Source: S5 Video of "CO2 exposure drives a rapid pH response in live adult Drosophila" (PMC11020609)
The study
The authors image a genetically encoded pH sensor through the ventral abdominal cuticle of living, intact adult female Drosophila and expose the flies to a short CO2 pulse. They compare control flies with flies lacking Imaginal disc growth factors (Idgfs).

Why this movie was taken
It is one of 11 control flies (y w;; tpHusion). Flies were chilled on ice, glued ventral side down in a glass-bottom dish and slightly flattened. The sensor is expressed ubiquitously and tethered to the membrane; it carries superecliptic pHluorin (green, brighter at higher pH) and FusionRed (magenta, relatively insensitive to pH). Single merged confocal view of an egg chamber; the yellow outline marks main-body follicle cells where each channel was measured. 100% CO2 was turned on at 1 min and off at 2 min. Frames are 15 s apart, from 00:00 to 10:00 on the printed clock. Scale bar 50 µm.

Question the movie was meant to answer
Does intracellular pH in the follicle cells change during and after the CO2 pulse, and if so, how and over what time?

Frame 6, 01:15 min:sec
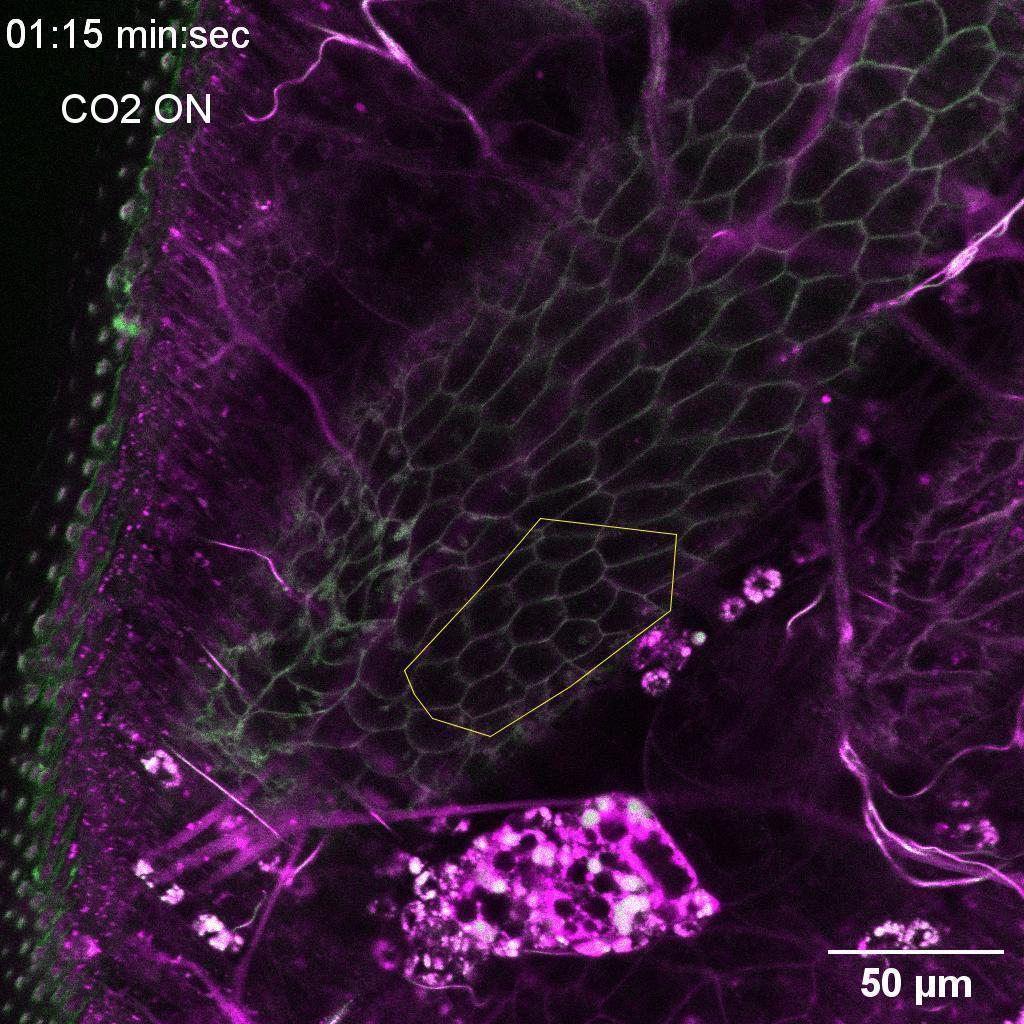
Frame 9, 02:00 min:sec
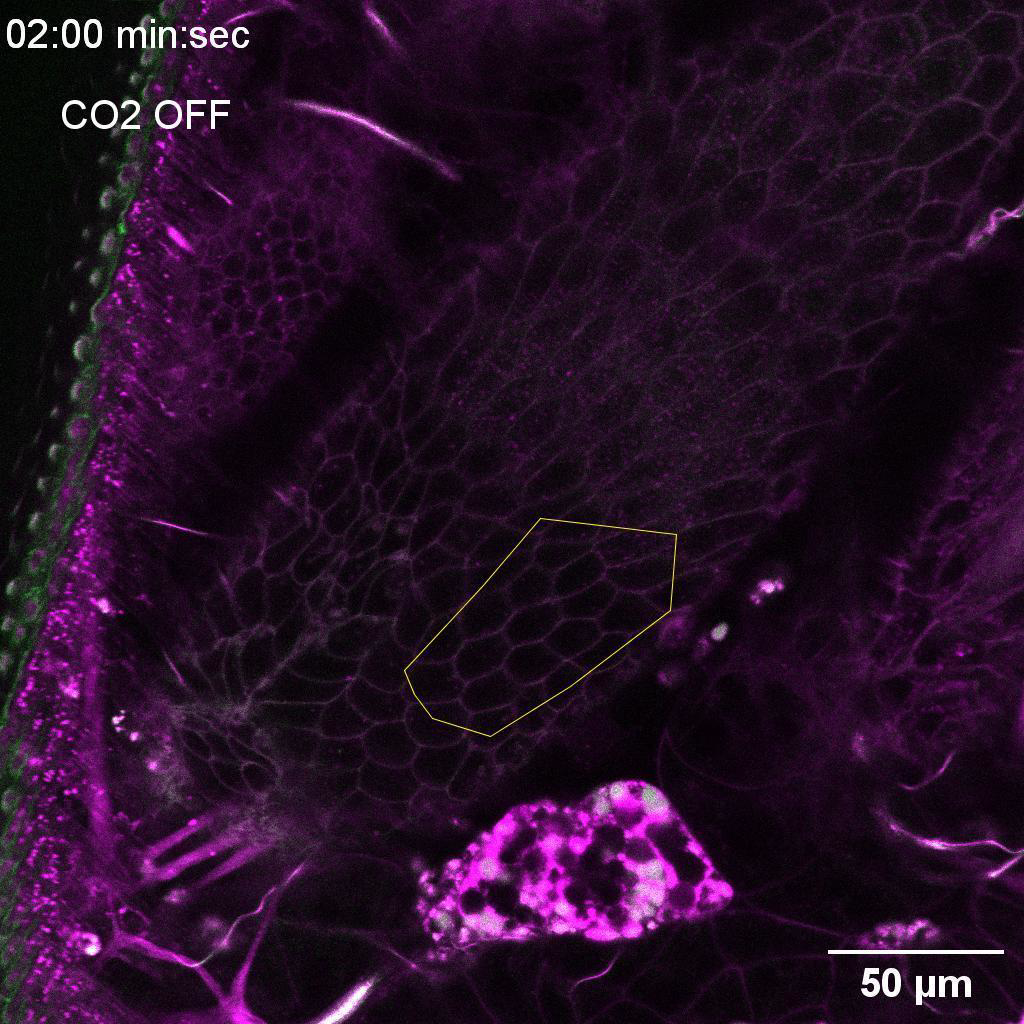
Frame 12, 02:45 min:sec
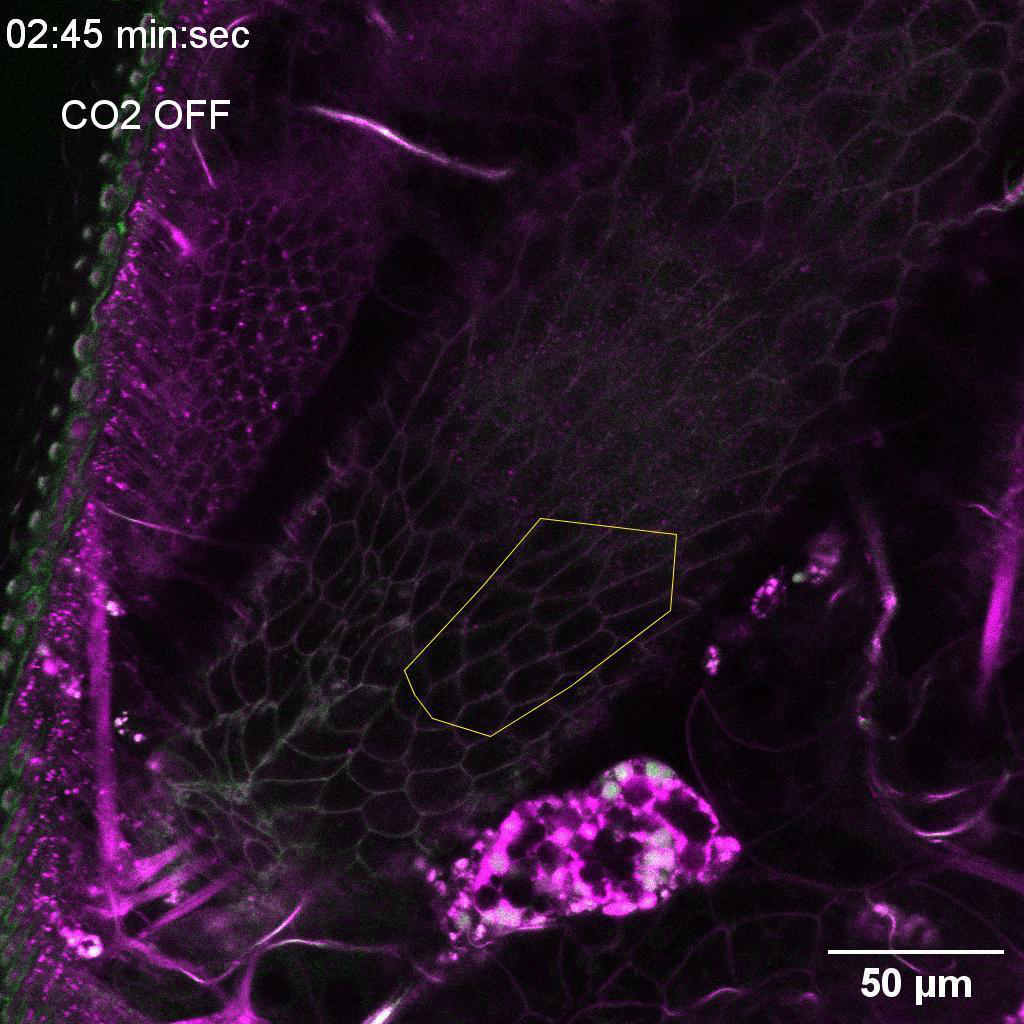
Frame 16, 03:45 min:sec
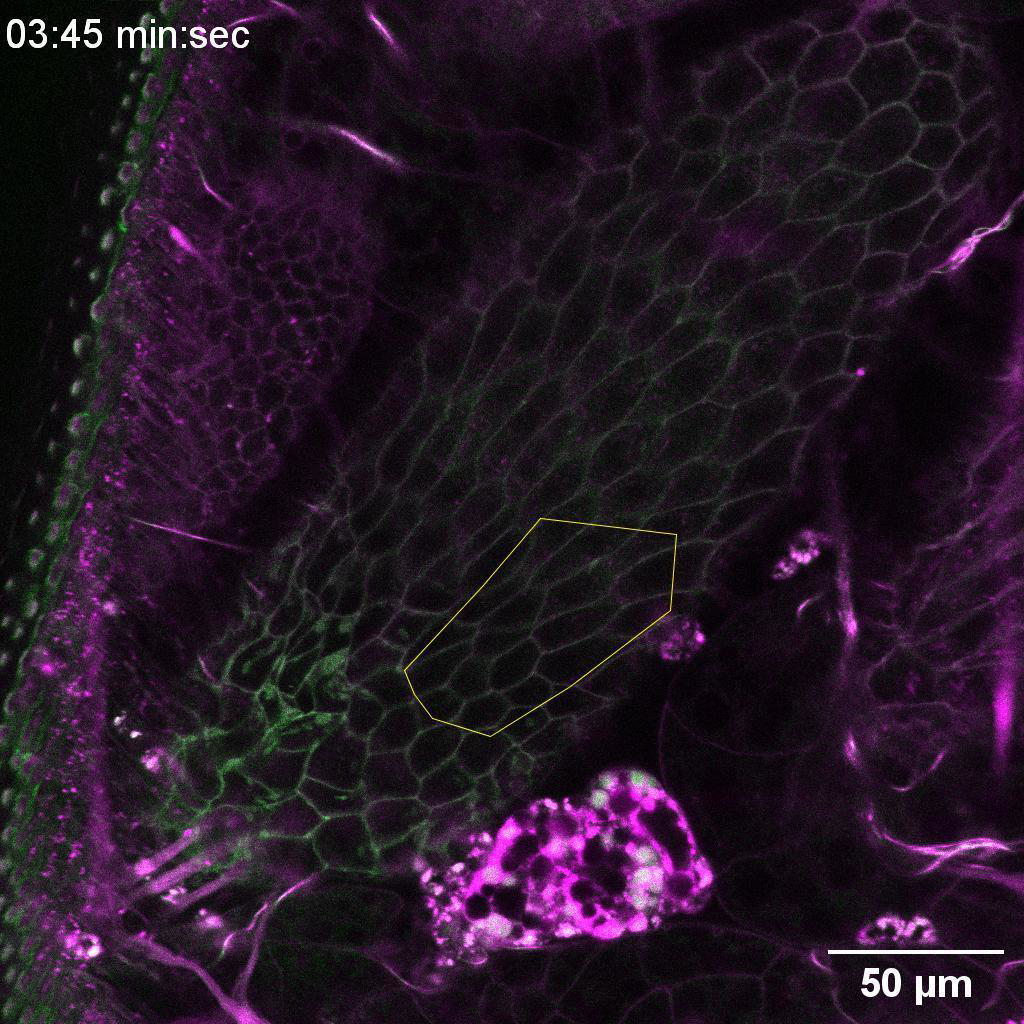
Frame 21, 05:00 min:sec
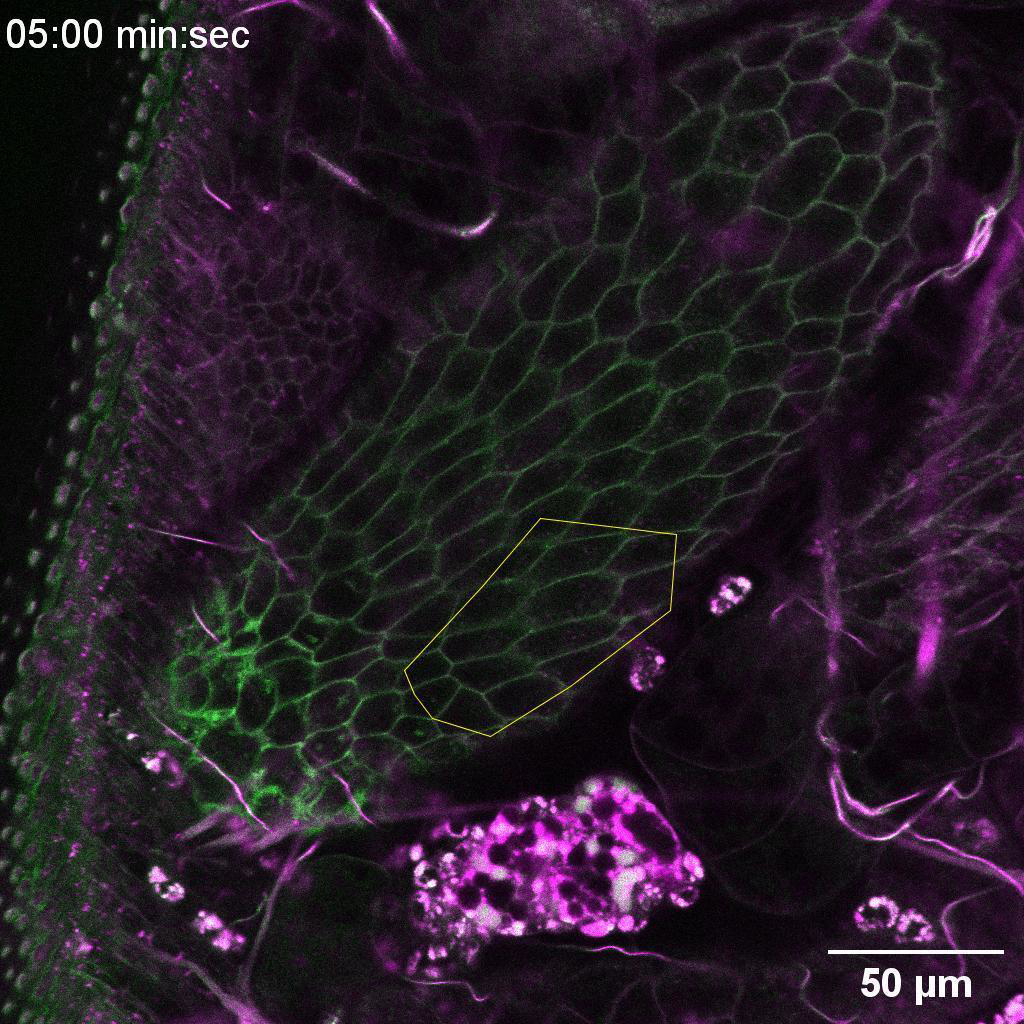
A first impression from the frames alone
Ovarian movement stops in CO2, returns as small jolts before the pH ratio is back, then becomes large swings. Seen: after one last slide of tens of µm at 01:15, the outlined cells shift only 1–3 µm per frame during the gas. Slow drift follows. Jolts of about 16 µm return between 04:15 and 04:30, while the follicle ratio is still below its start. Swings of about 45–50 µm per frame come only from 07:00. Known: ovarian contraction is myogenic and the ovariole sheath lacks nerves (PMC1526757), so blocked nerve input is not an easy explanation. Inference: a direct effect of CO2, acid or low oxygen on muscle, with graded return of two activities (perhaps the ovariole sheath first and the outer sheath later) or a post-inhibition rebound. The pre-gas baseline is only 1 min, so a true rebound is unproven.

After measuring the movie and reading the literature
Carbon dioxide briefly stills the fly ovary
In six of six living flies examined, the restless ovary held nearly still late in a one-minute burst of carbon dioxide and began shifting again within a minute of shut-off, while its cells still looked acidic.

The fly ovary is rarely quiet: muscle sheaths around each ovariole and around the whole ovary contract by themselves. The first reader saw this movement stop in CO2 and return in stages. The stop is real; a staged return or rebound is not supported. Its cause cannot be tested here, as there is no nitrogen or weak-acid pulse, no fast imaging and no gas-free fly.

In the main movie the egg chamber makes a last slide of 52 µm, then shifts 0.8-3.6 µm per interval until 02:15, with the body wall steady. Dimness is not the reason: matching is best in the dimmest frames and imposed shifts were recovered. A quiet window at the same time appears in 6 of 6 movies, four controls and two Idgf mutants, and is among the two stillest of 38 windows in 5 of 6. In S6 it ranks sixth. In S6, S9 and S16 the evidence is mainly recovery of pattern match, since too few blocks match before gas to give a true displacement.

Movement reappears by 02:30-02:45 in 6 of 6, with my ratio at 0.34-0.54. By a stricter test it precedes ratio recovery in 5 of 6; S2 never meets that test. The first shifts may be slow drift rather than contraction, which I did not separate, and in S1 the body wall moves too.

The late swings of 45-50 µm are genuine but no larger than before gas: the chamber was about 55-95 µm from its first position by frames 4-5, with the nurse-cell pole exposed in both periods. Published rhythms of 12.5 and 5.7 contractions per minute cannot be told apart at 15 s per frame. The 'no nerves' argument holds for ovarioles only; the outer sheath is innervated. Neighbouring non-ovary tissue quietens in 4 of 5 movies, so the effect is not special to the ovary.

CO2 is already used to still mounted flies: it inhibits gut peristalsis and body movement, and pulses of it are used to prevent involuntary movement while imaging ovaries. The source paper mentions dramatic muscle-driven movement as a nuisance and plots no displacement.

I conclude that this is ordinary CO2 immobilisation seen in the ovary. What is left as new is the timing: movement resumes ahead of follicle pH. Direct action on muscle is plausible; lost nerve drive, low oxygen and passive motion remain open. Nitrogen and weak-acid pulses on isolated ovaries, filmed at 1 s, would decide.

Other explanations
1. Loss of nerve or hormone drive: about 20% as main contributor. For: the peritoneal sheath is innervated, so 'no nerves' holds for ovarioles only. Against: both sheaths beat in isolated tracts.
2. Passive motion from body wall or gut: about 25% as main cause. For: neighbours quieten in 4 of 5; the wall shifts about 11 µm around gas onset in S1 and S9, and in S1 also 4-5 µm at the restart. Against: the wall moves 0-1.1 µm at restart in the other five while the ovary moves up to 3.8-9.9 µm; cells bunch and stretch within the chamber.
3. Post-gas rebound: under 10%; pre-gas excursions are as large.
4. Two activities returning in turn: about 15%, untestable at 15 s per frame against 12.5/min and 5.7/min rhythms in bouts of about 1.1/min; no fixed order in the other movies.
5. Dimness or tracking artefact: under 3%.
6. Chance pause: under 3%; 6/6 share the time, but S6 is even stiller at 06:15-07:00.

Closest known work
PMC7004386 (Bellymount, passages opened), nearest for the effect: CO2 inhibits midgut peristalsis and overall body movement. Same gas and mount; no ovary timing or pH.
PMC11708215 (Bellymount-PT, passages opened), nearest for the organ: 4-min CO2 pulses prevent voluntary and involuntary movement while imaging ovaries in live females. It uses the stillness; the passages give no return time or pH.
PMC1526757 (passages opened): spontaneous rhythms of isolated ovarioles and peritoneal sheath; no CO2 in the passages.
PMC11020609: source paper.
Left as new: only the measured time course, with ovary movement resuming before the follicle ratio recovers. CO2 stopping the larval heart is recalled, and three searches (25, 32, 37) did not find it.

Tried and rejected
Automatic scale-bar reading failed in three movies; manual lengths used. Raw frame difference rejected because brightness falls in gas. Median displacement alone misleads where few blocks match. My whole-chamber ratio is noisy: in S1 it varies 0.63-1.31 before gas and recovers sooner than the authors' outlined ratio in Fig 2A''; S2 recovers near 4 min in Fig 2B''. Rebound tested and rejected. No genotype comparison with two mutants.

